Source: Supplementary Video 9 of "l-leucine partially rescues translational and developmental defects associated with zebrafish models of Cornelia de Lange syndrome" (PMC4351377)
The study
The authors inject 1-2-cell zebrafish embryos with morpholinos that lower the cohesin proteins Rad21 or Smc3, or the cohesin loader Nipbla/b, or with a random control morpholino. They raise the embryos in L-leucine or in inactive D-leucine, each with L-glutamine, and examine development, protein synthesis and the heart.

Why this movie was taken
It appears to belong to the set of supplementary videos of the heartbeat in live embryos, seen by normal brightfield stereoscope. There is one panel, with no fluorescent marker and no label; dark areas are natural pigment or thick tissue. The file has no caption of its own, so which morpholino and which leucine this embryo received, or whether it is a control, is not known. Age, frame interval and scale are not given; the movie has 285 frames of 640 by 480 pixels.

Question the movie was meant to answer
How does the heart look and beat in this embryo, and how regular and fast is the beat?

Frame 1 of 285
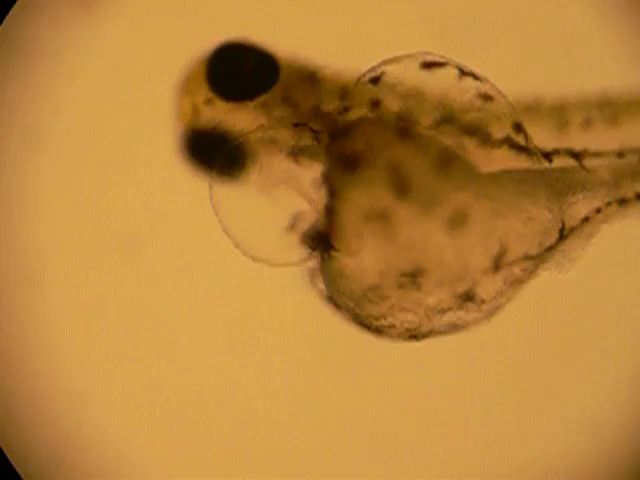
The embryo is a zebrafish whose two-chambered heart should move blood in series: the sinus venosus on the yolk fills the atrium, the atrium fills the ventricle, and the ventricle drives blood toward the gills and body. In a normal heart, pacemaker cells at the venous inlet start each beat, and the delay at the atrioventricular canal separates the two contractions. Cohesin and its loader Nipbl shape gene expression as well as holding sister chromatids together, and in other zebrafish work their loss disturbs heart development; the movie tests how well this heart beats, though its treatment is unknown.

The embryo is already in severe fluid imbalance. Clear fluid distends the pericardium into a thin-walled balloon beneath the head, and a second blister lifts the melanophore-bearing skin behind the head. Heavily pigmented eyes and branched melanophores suggest two days or more of development, while the yolk remains large. Within the pericardium the heart appears as pale, stretched tissue running from under the head to the yolk, where a dark mass may be pooled blood, pigment or both. Such oedema fits weak pumping, but failed osmoregulation or leaky vessels could also cause it. A single frame cannot reveal rate or rhythm.

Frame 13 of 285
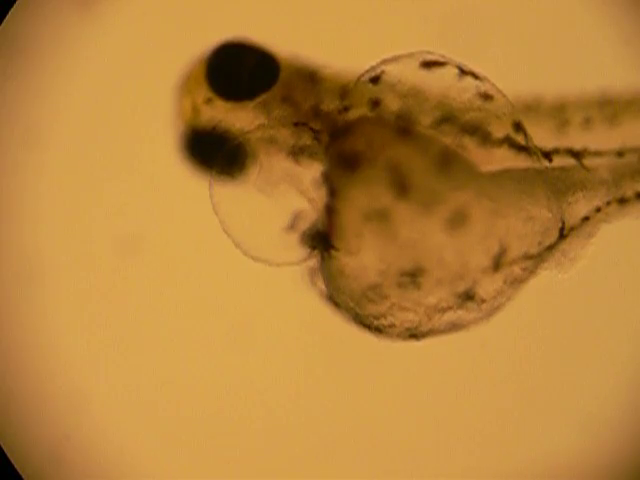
The heart beats once in these twelve frames, weakly but as a clear stroke of its own wall. The strand running to the yolk is carried toward the pericardial cavity, reaching its limit near frame 7, and springs back within about five frames. Near the peak the outer border of the lobe beneath the lower eye, probably the ventricle, is drawn inward. The lobe's lower border begins to draw in only near frame 13, so the two parts don't move as one. The strand shifts by only about 3% of the eye's width, too little to show a chamber emptying. A tube fixed at both ends would straighten like this as its muscle shortens, so contraction is the likely cause.

A reddish streak along the front of the yolk is probably blood in or near the venous inlet, where it would wait to enter the atrium; it doesn't advance with the stroke. The dark mass just below has spiky, branching edges, so it is more likely a melanophore than pooled blood. The pericardial balloon keeps its size, as expected for fluid that accumulated earlier.

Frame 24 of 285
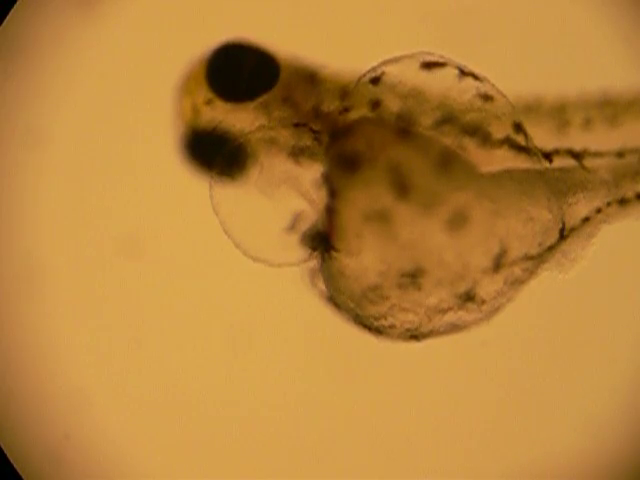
The heart relaxes after its stroke and then rests, without starting a second one here. The strand toward the yolk is farthest from the pericardial cavity near frame 15, drifts back over about five frames and is almost still from frame 20 to 24. The lobe beneath the lower eye, tentatively the ventricle, has its lower border drawn in most around frame 16 and lets it down again. This slow return after a fast stroke is what relaxing heart muscle would show. The lobe's inward movement comes several frames after the strand has recoiled, so the two may contract in sequence, inlet part first, although the recoiling strand could also simply pull on the lobe.

The reddish streak at the front of the yolk persists, with no visible surge into the heart during this filling phase. If it is blood, little is drawn forward. Weak contraction, a blocked or narrowed inlet, or too few red cells to reveal flow could each explain this.

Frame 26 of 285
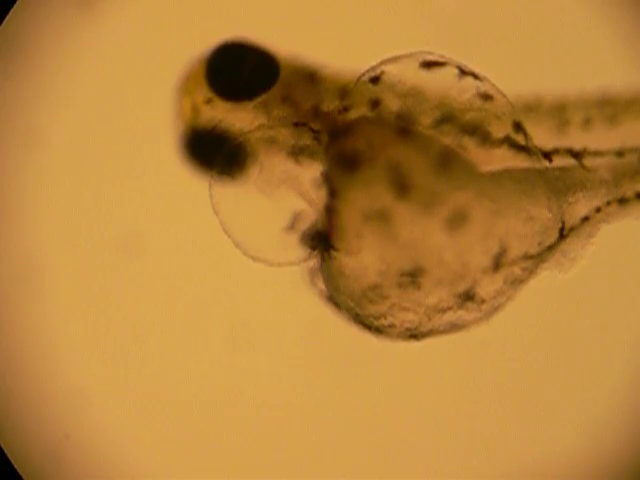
The heart starts its next contraction in these two frames. The strand running back to the yolk, at rest at frame 24, begins to move toward the pericardial cavity at 25 and has gone well over halfway by 26. It also looks crisper, and this is real wall movement, because the eyes, yolk and pericardial wall don't share it. The stroke isn't complete yet, so its size can't be judged here.

The onset is abrupt after a still period, as expected when a pacemaker impulse reaches relaxed muscle. In other zebrafish work the pacemaker cells sit at the venous pole and contraction begins in the inflow region before the atrium and ventricle (PMC3473062). The reddish streak at the front of the yolk doesn't change, so no blood is seen entering the heart.

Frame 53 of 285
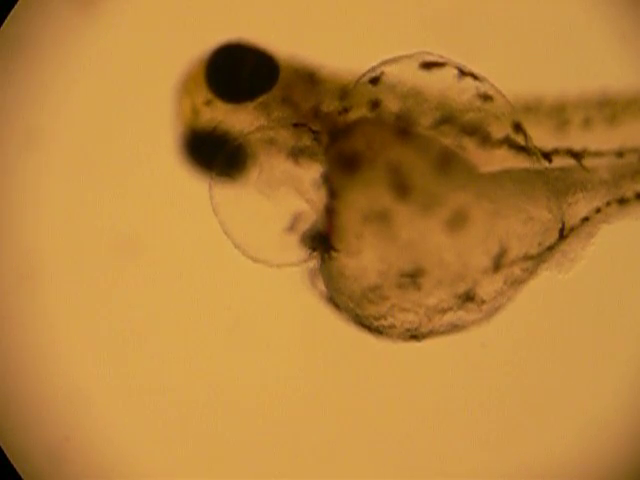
The heart completes one beat here and reaches the peak of another. The strand is nearest the pericardial cavity near frame 29 and again near frame 51, about 22 frames apart, with a fast recoil, a slower relaxation and a short rest between them. At each peak the outer border of the lobe beneath the lower eye is drawn inward as well, so the beat involves the head end of the heart and not only the inlet strand. The pacemaker and at least some conduction are therefore working.

The output still looks poor. The strand shifts by only about 3% of the eye's width, neither part visibly empties, and the reddish streak at the front of the yolk doesn't advance. Zebrafish hearts of two to three days beat about 140 to 170 times a minute (PMC13262856). A beat every 22 frames would be roughly half that at 25 to 30 frames per second, but the true frame interval is unknown. The swollen pericardium doesn't change, as expected for fluid that builds up over hours.

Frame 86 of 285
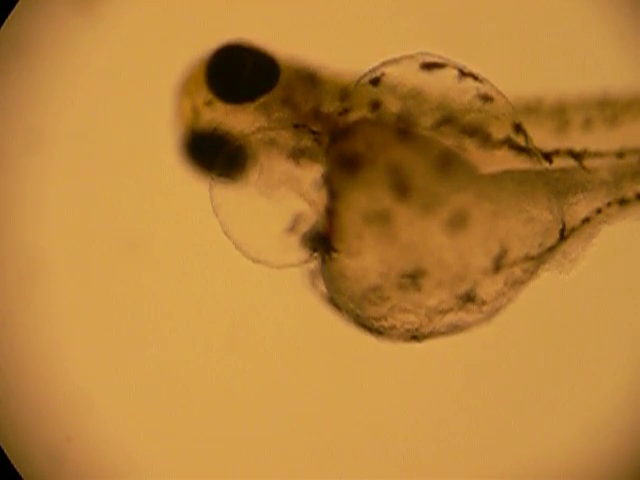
The heart keeps its rhythm, with one full stroke peaking near frame 72, again about 22 frames after the one before. The strand swings toward the pericardial cavity, recoils, overshoots slightly to the other side near frame 80 and then relaxes. Its ends stay anchored, so the stroke shows as a bend of the strand and not as a travelling shift. The eye and the pericardial wall don't follow it, which places the movement in the heart itself.

The reddish streak at the front of the yolk stays in place. If it is blood, a regular beat is doing little to draw it forward through the venous inlet. The heart is therefore paced but pumps feebly. Stretching by the swollen pericardium may have thinned the muscle and reduced its filling, so weak output and oedema could reinforce each other, though the frames cannot show which came first.

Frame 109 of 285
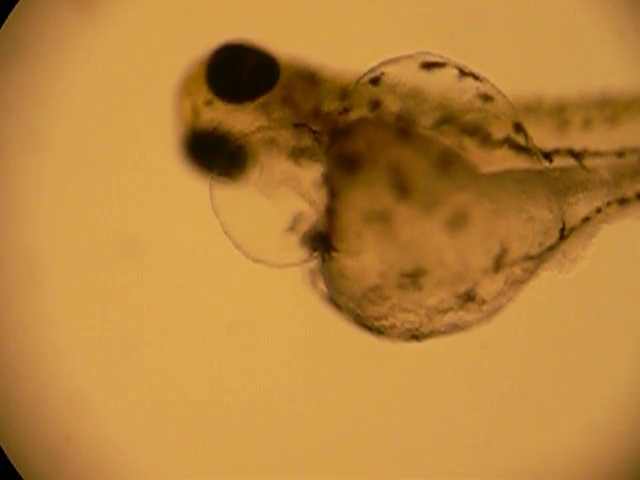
The heart beats once more, with the stroke peaking near frame 94 and the same spacing of about 22 frames. The strand swings toward the pericardial cavity, then back by frame 102, and is settling as the interval ends. The beats so far are evenly spaced and similar in size, so a pacemaker is firing steadily and each impulse reaches contracting muscle. Blocked conduction with dropped beats isn't seen.

A small hooked grey body near the yolk, either a melanophore on the pericardial wall or a fold of tissue, hardly moves with the beat, so it probably isn't part of the contracting wall. A strongly beating chamber beside it should tug on it or stir the fluid, and I see almost none of that. The reddish streak on the yolk front neither lengthens nor drains, so any blood there is probably close to stagnant. The fault seems to lie in the force or filling of each stroke more than in its timing.

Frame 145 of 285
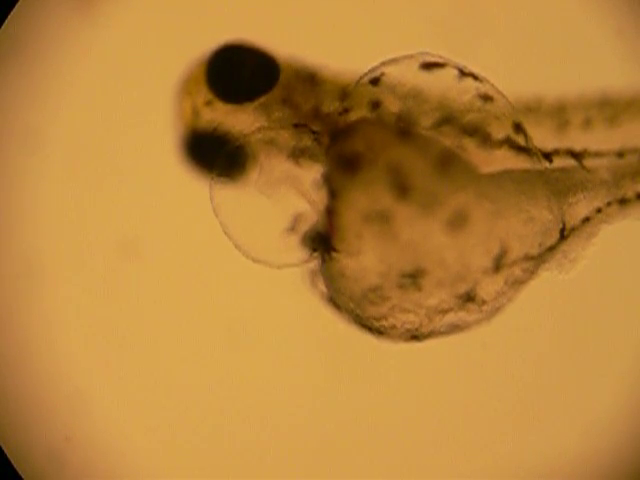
The heart beats twice in this interval, with strokes peaking near frames 116 and 138. The spacings are 22 and 21 frames, so the rhythm stays regular. Each time the outer border of the lobe beneath the lower eye is drawn inward at about the peak of the strand's swing, and the lobe's lower border draws in about five frames later, after the strand has recoiled. That repeated order fits contraction passing from the inlet part to the head end, as from atrium to ventricle, although a recoiling strand pulling on the lobe would give a similar lag.

The reddish streak on the yolk front persists without draining, so any blood there is not visibly being drawn into the atrium. The muscle is clearly paced, but if it is stretched thin and poorly filled, even regular shortening would move little blood.

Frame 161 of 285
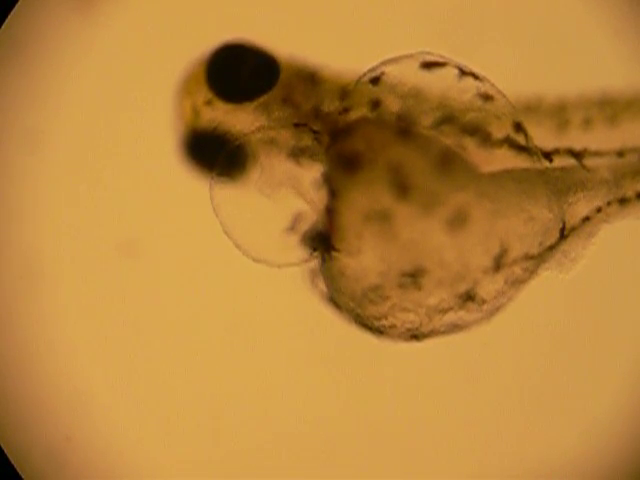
The heart beats once here, with its stroke peaking near frame 159. The lobe's outer border is drawn inward a frame or so later, which is why its edge looks different at 161 from 145, when the heart was recoiling from the previous beat. The spacing is again 22 frames. The stroke remains too small to show a chamber emptying, and the reddish streak stays put, so the output still looks very low.

A failing pump need not mean a dying embryo. Zebrafish embryos can survive several days without circulation (PMC7554775), because animals this small take up enough oxygen through the skin. This embryo's trunk and fin-fold edges stay translucent, without the widespread clouding of dead tissue, which fits that reserve. The unchanged pericardial and dorsal swellings suggest a long-standing fluid imbalance, though whether weak pumping caused it is still open.

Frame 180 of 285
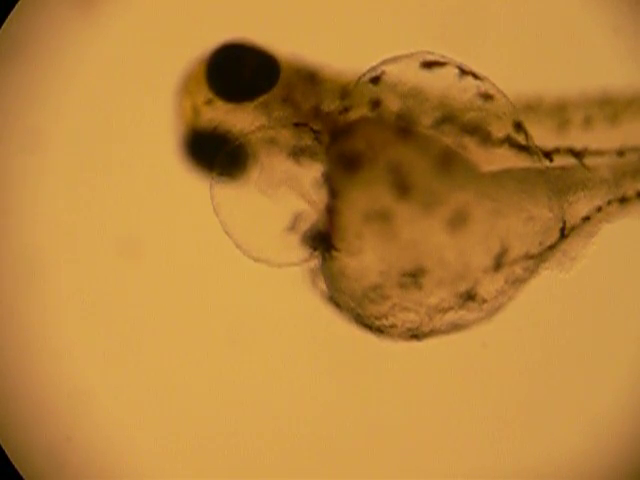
The heart relaxes from its last stroke, rests and begins the next one. The strand is carried farthest from the pericardial cavity near frame 167, settles, stays almost still from about 172 to 177 and moves off again at 178. A rest phase before every stroke should allow filling, yet the reddish streak along the yolk front neither advances nor drains.

The stretched form offers one reason the heart might pump poorly. By this age a normal zebrafish heart has looped, setting a rounded ventricle beside the atrium. Here the pale lobe and the strand lie in line between head and yolk, and only their different timing suggests two parts. In other zebrafish work, loss of Nipbl prevents normal looping of the heart in most embryos (PMC3201913). This heart could have arisen that way, or the swollen pericardium could have pulled it straight later. The unknown treatment means neither origin can be assigned.

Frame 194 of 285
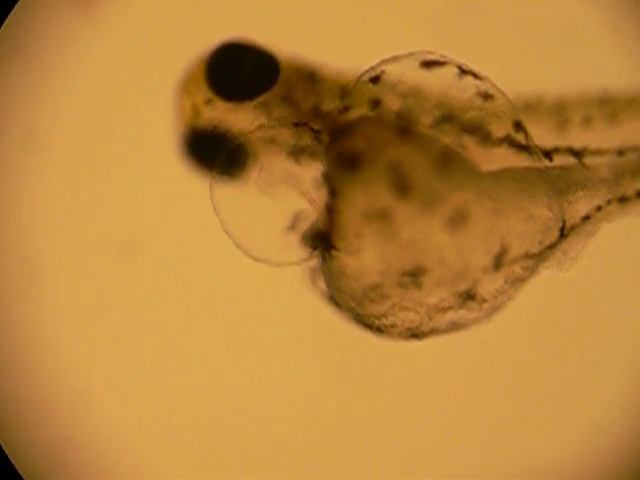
The heart completes another weak beat, and its pallor suggests that few red cells are inside it. The stroke peaks near frame 182, 22 frames after the one before. The outer border of the lobe beneath the lower eye is drawn inward at the peak and springs back within about three frames. The strand recoils to its far position by about 190 and then relaxes.

A well-filled heart at this age usually looks reddish, whereas this one stays pale while the only clearly reddish streak remains along the yolk front. If that streak is blood, some red cells have formed but are held up before the heart. In another zebrafish mutant with weakly contracting hearts, tbx20, swollen pericardium, stretched chambers and blood congested at the inflow occur together (PMC5132222). Reduced blood formation could add to the pallor: rad21 mutation removes early runx1 expression in blood-forming mesoderm (PMC7750468). This embryo's unknown treatment prevents choosing between them, and a thin lumen could look pale anyway.

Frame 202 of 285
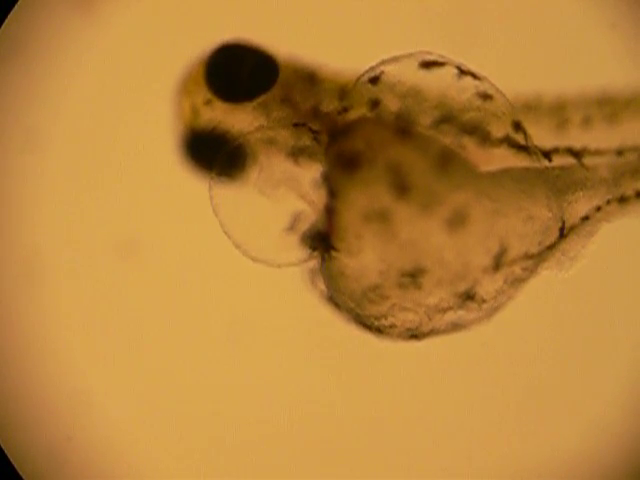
The heart passes from rest into its next contraction. The strand toward the yolk is almost still from frame 195 to 199, then starts toward the pericardial cavity at 200 and is close to its limit by 202. Its softer look at the end is the stroke in progress. The head and pericardial wall drift together very slightly, and the strand moves relative to them, so this is heart motion.

In the beats already seen, the part of the strand nearest the yolk reaches its limit about two frames before the part nearest the lobe. That is the direction expected if the impulse starts at the venous inlet and spreads toward the ventricle, as in normal zebrafish embryos (PMC3473062). The shift is still only a few per cent of the eye's width, and the reddish streak on the yolk front stays put, so inflow looks poor despite orderly activation.

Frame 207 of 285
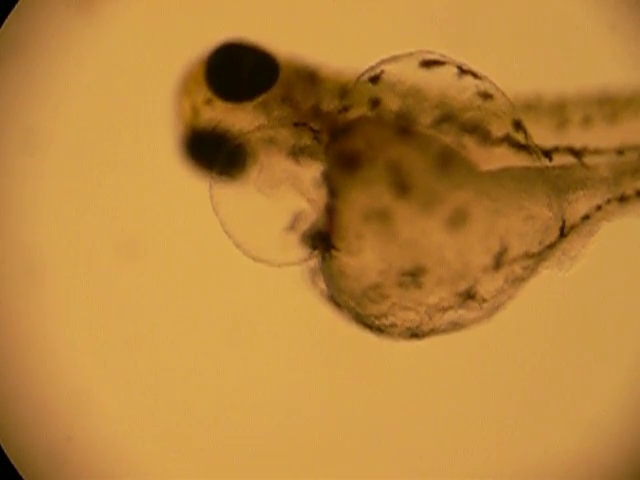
The heart reaches the peak of a beat and recoils. The strand is nearest the pericardial cavity at frames 203 to 204 and swings back quickly by 206 to 207. The pale lobe beneath the lower eye, tentatively the ventricle, has its outer border drawn inward around 204 to 205, and that border then springs outward, so the lobe looks fuller by 206. The lobe may be filling as the inlet part finishes contracting, or it may only be released from the strand's pull; the outline alone can't tell.

The stroke comes 22 frames after the one before, so the rhythm is unchanged. The whole embryo drifts slightly here, but the heart's movement remains when the drift is discounted. The reddish streak on the yolk front neither moves forward nor drains, so the beat still delivers little blood.

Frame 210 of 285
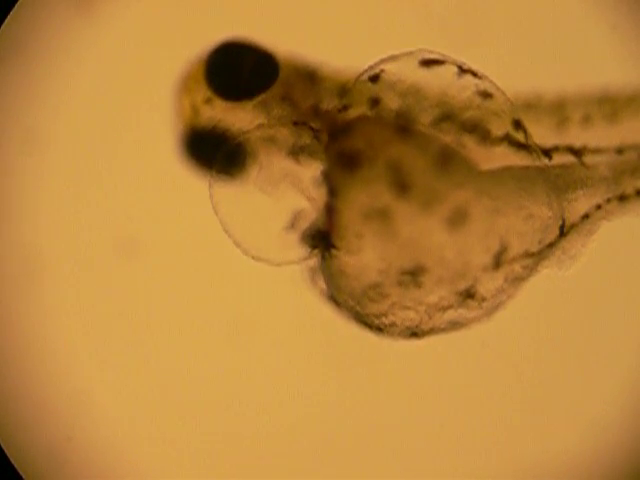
The heart is in the second half of its beat over these three frames. The strand goes on swinging away from the pericardial cavity, nearing its far position by frame 210. The lower border of the lobe beneath the lower eye draws in at about frame 209, several frames after the strand recoiled. If that is the ventricle shortening, it follows the inlet part by roughly a quarter of a beat, the order a working heart should keep. The strand's movement could also lift the border passively.

The eyes, pericardial wall and dorsal blister shift very slightly together, so the whole embryo is drifting, but the heart moves relative to them. The reddish streak on the yolk front doesn't advance. Too little of the beat falls in this interval to add to the measure of rate.

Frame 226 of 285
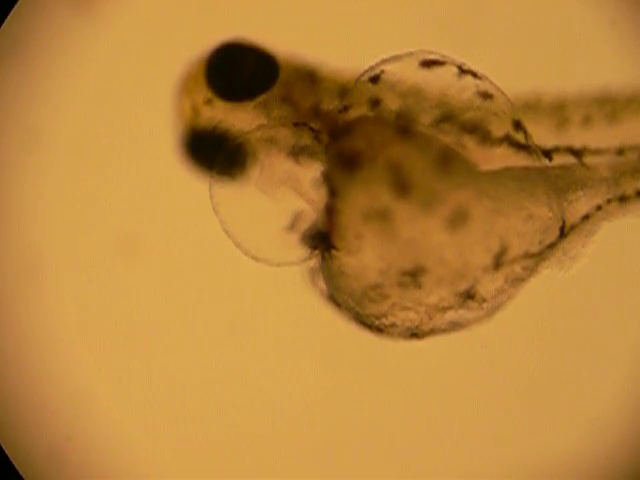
The heart relaxes, rests and beats again. The strand is farthest from the pericardial cavity near frame 211, settles by about 217, stays nearly still until 221 and then swings to the peak of the next stroke at about 226. That is 22 frames after the previous stroke. The lobe's border looked steady around 218 to 221 because the heart was at rest, not because it was contracting.

The recurring rest before each stroke argues against fibrillation or a heart that fails to relax. The muscle is contracting, so the lack of visible blood movement suggests that its shortening doesn't become useful flow, perhaps because the lumen is nearly empty or blood slips back through an immature, valveless canal. The frames can't distinguish these.

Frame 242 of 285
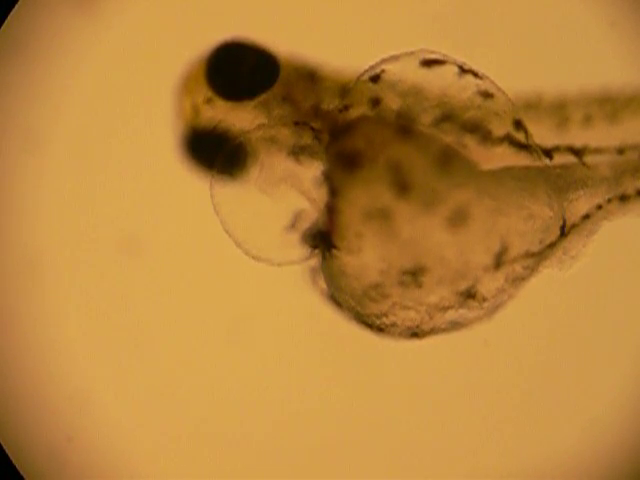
The heart recoils and relaxes from the stroke that peaked at about frame 226, and reaches rest without starting another. The strand is farthest from the pericardial cavity near frame 233. The lower border of the lobe, tentatively the ventricle, is drawn in at about 232 and then let down. From about 238 to 242 both are nearly still.

The reddish streak on the yolk front stays where it was. During each stroke the yolk margin beside it is tugged very slightly toward the heart, by well under 1% of the eye's width, so the inlet is mechanically attached to the beating strand. If the streak is blood, even a back-and-forth slosh, which a weak or valveless heart can still produce, isn't visible there. That fits very little pressure being generated, although packed or clotted red cells might not move under a weak pull.

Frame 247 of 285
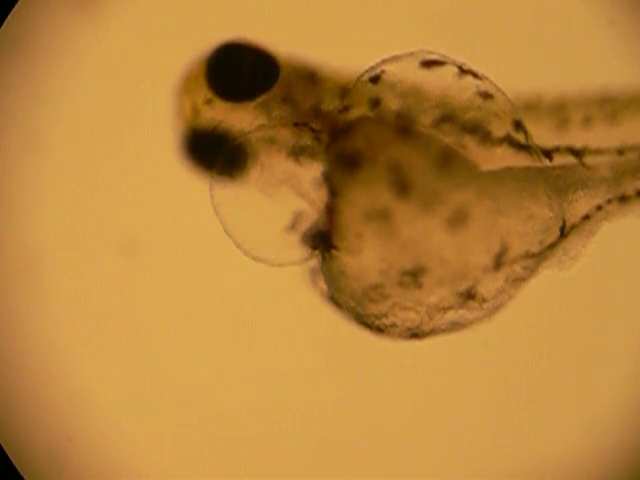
The heart contracts again in these five frames. The strand running back to the yolk leaves its rest position at frame 243, is well on its way by 245 and reaches the pericardial side of its swing at 247, 21 frames after the previous peak. As the stroke ends, the outer border of the lobe beneath the lower eye is drawn inward. The clearer look of the strand around frame 245 is this movement.

The contraction phase takes only about four frames of a beat lasting about 22, so most of each cycle is recoil and rest. The heart therefore has time to fill, yet the reddish streak on the yolk front stays put and no blood is seen entering. Slow filling time is thus unlikely to be what limits the output; a poor supply at the inlet or a stiff, stretched wall fits better, though neither is measured here.

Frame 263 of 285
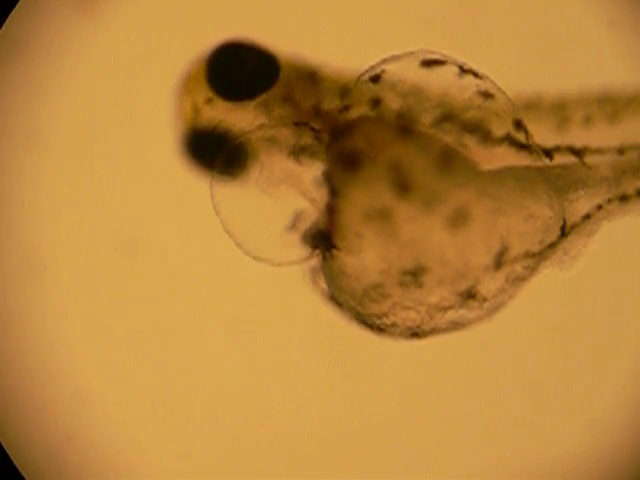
The heart recoils and relaxes from the stroke at frame 247 and is at rest for much of this interval. The strand is farthest from the pericardial cavity near frame 255. The lobe beneath the lower eye has its lower border drawn in at about the same time and lets it down by about 260, so the rounder border then is the lobe relaxing. No new stroke begins by 263, as expected from the spacing of earlier beats.

The reddish streak on the yolk front persists without advancing. The body is otherwise still, with no trunk twitch or eye movement. Embryos are often anaesthetised for such filming, and in zebrafish too much tricaine can slow and weaken the heartbeat. Whether it was used here isn't stated. Anaesthetic might therefore add to weak or slow pumping, but the long-established swelling couldn't have built up during a brief exposure.

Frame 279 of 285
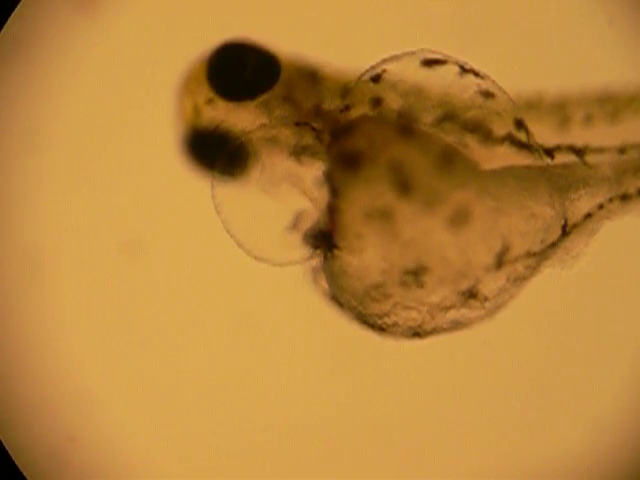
The heart beats once more, with the stroke peaking near frame 269, 22 frames after the last. The strand swings toward the pericardial cavity, the lobe's outer border is drawn inward about a frame later, and the strand has recoiled to its far position by 276. By 279 it is relaxing, which is why it looks softer.

This is the thirteenth stroke. The spacing has stayed at 21 to 22 frames throughout, varying by about 2%, with no missed or early beat. The rhythm is therefore very regular. The reddish streak has not advanced over those thirteen beats, and neither part has visibly emptied, so steady pacing is paired with very little forward flow. That separates this heart from an arrested or arrhythmic one: its weakness lies in how much each stroke moves, and possibly also in a slow rate if the filming speed was ordinary.

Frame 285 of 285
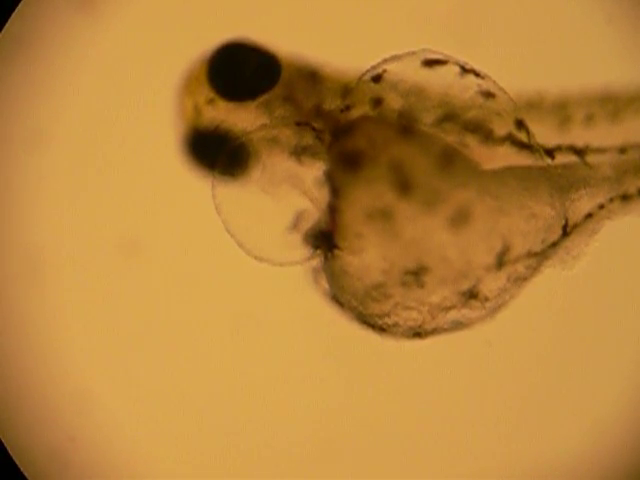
The heart finishes relaxing from the stroke that peaked at frame 269 and comes to rest. The strand, still slightly away from the pericardial cavity at 279, settles back over the next two or three frames and is steady from about 282 to 285. Its thinner, straighter look by then is the rest position it has taken before each earlier beat, not a new contraction. The next stroke would not be due until a few frames after the movie ends.

The eyes, pericardial wall and nearby melanophore don't share the change, so it belongs to the heart. The reddish streak stays put during this filling time, as in earlier beats. The heart is thus alive, regularly paced and able to relax, but nothing shows it taking in much blood, and the unknown treatment leaves the cause open.

